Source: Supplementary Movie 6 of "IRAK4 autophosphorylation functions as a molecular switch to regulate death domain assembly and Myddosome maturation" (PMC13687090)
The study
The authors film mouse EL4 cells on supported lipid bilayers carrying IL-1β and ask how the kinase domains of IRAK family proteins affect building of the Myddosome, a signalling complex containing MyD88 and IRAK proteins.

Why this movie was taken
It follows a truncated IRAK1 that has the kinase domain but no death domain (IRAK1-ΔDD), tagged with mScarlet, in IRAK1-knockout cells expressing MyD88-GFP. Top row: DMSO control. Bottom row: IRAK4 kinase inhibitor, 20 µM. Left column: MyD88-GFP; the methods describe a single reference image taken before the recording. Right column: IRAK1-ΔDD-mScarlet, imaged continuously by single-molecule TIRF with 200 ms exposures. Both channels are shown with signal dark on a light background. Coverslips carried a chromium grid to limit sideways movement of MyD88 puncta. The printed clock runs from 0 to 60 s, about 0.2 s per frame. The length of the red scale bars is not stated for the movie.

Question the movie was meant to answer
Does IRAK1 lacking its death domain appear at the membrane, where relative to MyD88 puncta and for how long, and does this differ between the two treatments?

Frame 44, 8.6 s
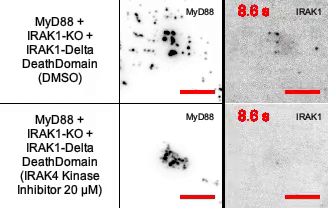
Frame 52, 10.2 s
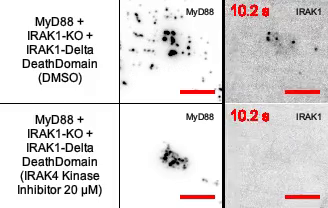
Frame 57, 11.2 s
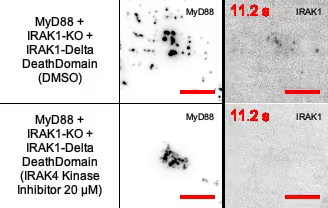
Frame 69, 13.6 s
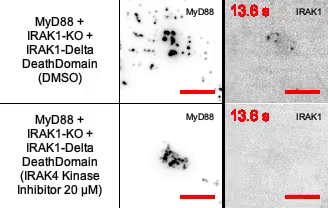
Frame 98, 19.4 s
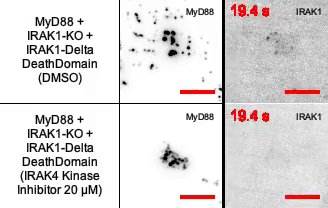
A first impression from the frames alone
Two single-frame IRAK1-ΔDD visits survive IRAK4 inhibition, at different places in the MyD88 group. Seen: distinct puncta at 8.6 s and 18.4 s only, each in one frame and both over MyD88, against near-continuous puncta in the DMSO cell. Inference: the drug may not remove docking but turn it into encounters shorter than about 0.4 s, as if IRAK4 activity stabilises a contact that still forms. Incomplete inhibition, IRAK1-ΔDD binding that does not need kinase activity, or noise could also explain them. Shortened dwell and reduced arrival rate imply different mechanisms (phosphorylation-stabilised contact versus creation of the binding site), and 200 ms exposures would under-detect shortened visits.

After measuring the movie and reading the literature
One clear IRAK1 visit remains under IRAK4 inhibitor
In one drug-treated cell filmed for a minute, one convincing and one doubtful brief flash of truncated IRAK1 appear over MyD88, against hundreds in one control cell, which shows fewer detectable visits but not whether the drug shortens them.

What could not be tested comes first. Visits shorter than the 200 ms exposure, further inhibited cells, and the paper's own dwell histogram were out of reach; Fig. 4 could not be displayed. Everything below comes from one cell per treatment.

IRAK1 without its death domain can reach MyD88 clusters only through its kinase domain. The question is whether the rare flashes left under IRAK4 inhibitor reveal docking that still forms but breaks quickly.

One of the two reported flashes is convincing. At 8.6 s a spot of single-molecule width appears on saturated MyD88, far above every other spot in its panel. It leaves a trace in the next frame, so it is not strictly a one-frame event. The 18.4 s flash is doubtful: dimmer, narrower than control molecules, and in a patch dark in neighbouring frames. An equally strong spot of molecular width appears outside the cell.

Location gives little help. Three of four tracks in the inhibited panel lie on MyD88, but 17.5% of locally shifted masks do as well. The same test succeeds in the control, where 81% of 269 tracks lie on MyD88 and 0.3% of shifts match that. So docking is shown for the control and not for the inhibited cell.

What differs plainly is number: two or three tracks against 161-412 in the control, 32 to 97-fold fewer per area for any display gain between 1 and 3. Ordinary full-frame visits were not missed, since injected spots of amplitude 35 or more were recovered at 93-100%. Lower expression may explain about twofold (inferred).

Brevity does not separate the treatments. Of control tracks, 28-39% last one frame. Among bright ones it is 7-18%, so the 8.6 s event is somewhat short for its brightness, which goes against my reading. If the drug only shortened visits, mean dwell would have to be about 20-39 ms, and a 0.2 s event would then be expected 0.005-0.26 times (hand calculation). That speaks mildly against shortening alone, on one event.

The paper covers the measurable part: visits are single-molecule, transient and less frequent under inhibitor, with dwell histograms for both treatments. Phospho-IRAK4 is lost at 20 µM, yet some IRAK1 stays in the MyD88 pull-down. Native PAGE is reported to show pairing only with phosphorylated IRAK4 kinase domain, favouring creation of the site. A macrophage study found more IRAK1 with MyD88 under inhibitor, in bulk.

Conclusion: in these two cells, far fewer detectable visits and at least one real residual event. Whether the drug shortens visits, and why they are fewer, is untested here. Inhibited cells imaged at 10-30 ms would decide.

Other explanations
1. Shortened dwell with unchanged arrival (the reader's idea), about 12%. For: 200 ms exposures would hide such visits; frame 44 is short compared with bright DMSO tracks. Against: scaling DMSO counts for area and half expression gives about 42-106 expected arrivals; with 2 detections and a detection limit of 0.08-0.12 s (assumed from threshold against brightness) mean dwell would be about 20-39 ms, predicting 0.005-0.26 events of 0.2 s or longer (hand calculation extending a check with a check counts). Frame 44 with its tail is about that long. This rests on one event and assumes exponential dwell; a mixture of fewer and shorter visits is not excluded.
2. Chance molecules over the cell rather than docking: about 35% for frame 44 and 60% for frame 93 (not exclusive with the main explanation). For: the off-cell spot at frames 227-228, 63% MyD88 coverage, and the mask-shift result. Against: frame 44 is clearly brighter than any off-MyD88 spot.
3. Noise or compression: rejected for frame 44 (z above 12, molecular width, tail); about 40% for frame 93.
4. Incomplete inhibition: the paper's blots show pIRAK4 lost at 20 µM, but IL-2 remains 6-fold and weak IRAK1 remains in the MyD88 pull-down. About 25% as cause of a true docking event.
5. Lower expression or poorer contact: perhaps twofold, too small alone for 32-97-fold.

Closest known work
PMC13687090 (source, opened): same assay; fewer events under inhibitor and dwell histograms for both treatments. Left as new: only the untested idea that phosphorylation slows departure from a contact that forms anyway.
PMC6166714 (opened, passages): nearest outside paper. In macrophages IRAK4 inhibition increased MyD88 association with IRAK4 and IRAK1, so kinase activity was dispensable there; bulk pull-downs, full-length protein, no dwell.
PMC8105725 (opened, passages): same laboratory and cell system; 20 µM PF-06650833 did not change MyD88 oligomer size or lifetime; IRAK1 dwell under inhibitor not found in those passages.
PMC5460469 and PMC7955167 (not opened, search results only): IRAK1/IRAK4 activation and IRAK3 pseudokinase structure.

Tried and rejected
Repeated frames: no near-identical consecutive frames in the inhibited IRAK1 panel. Clock-edge peaks at y=122 were artefacts and were cropped. Noise bursts: frames 44 and 93 are not extreme (z spread 1.15 and 1.12, median 1.06). Median baselines depress often-occupied DMSO sites, so dwell was repeated with a 25th-percentile baseline and gap closing. Dependence on display gain: ratio stays 32-97; my first single figure of 85-fold was too exact. Bleaching: diffuse signal falls by only a few grey levels and DMSO track starts stay level. Kinase-dead movies uninformative on dwell.

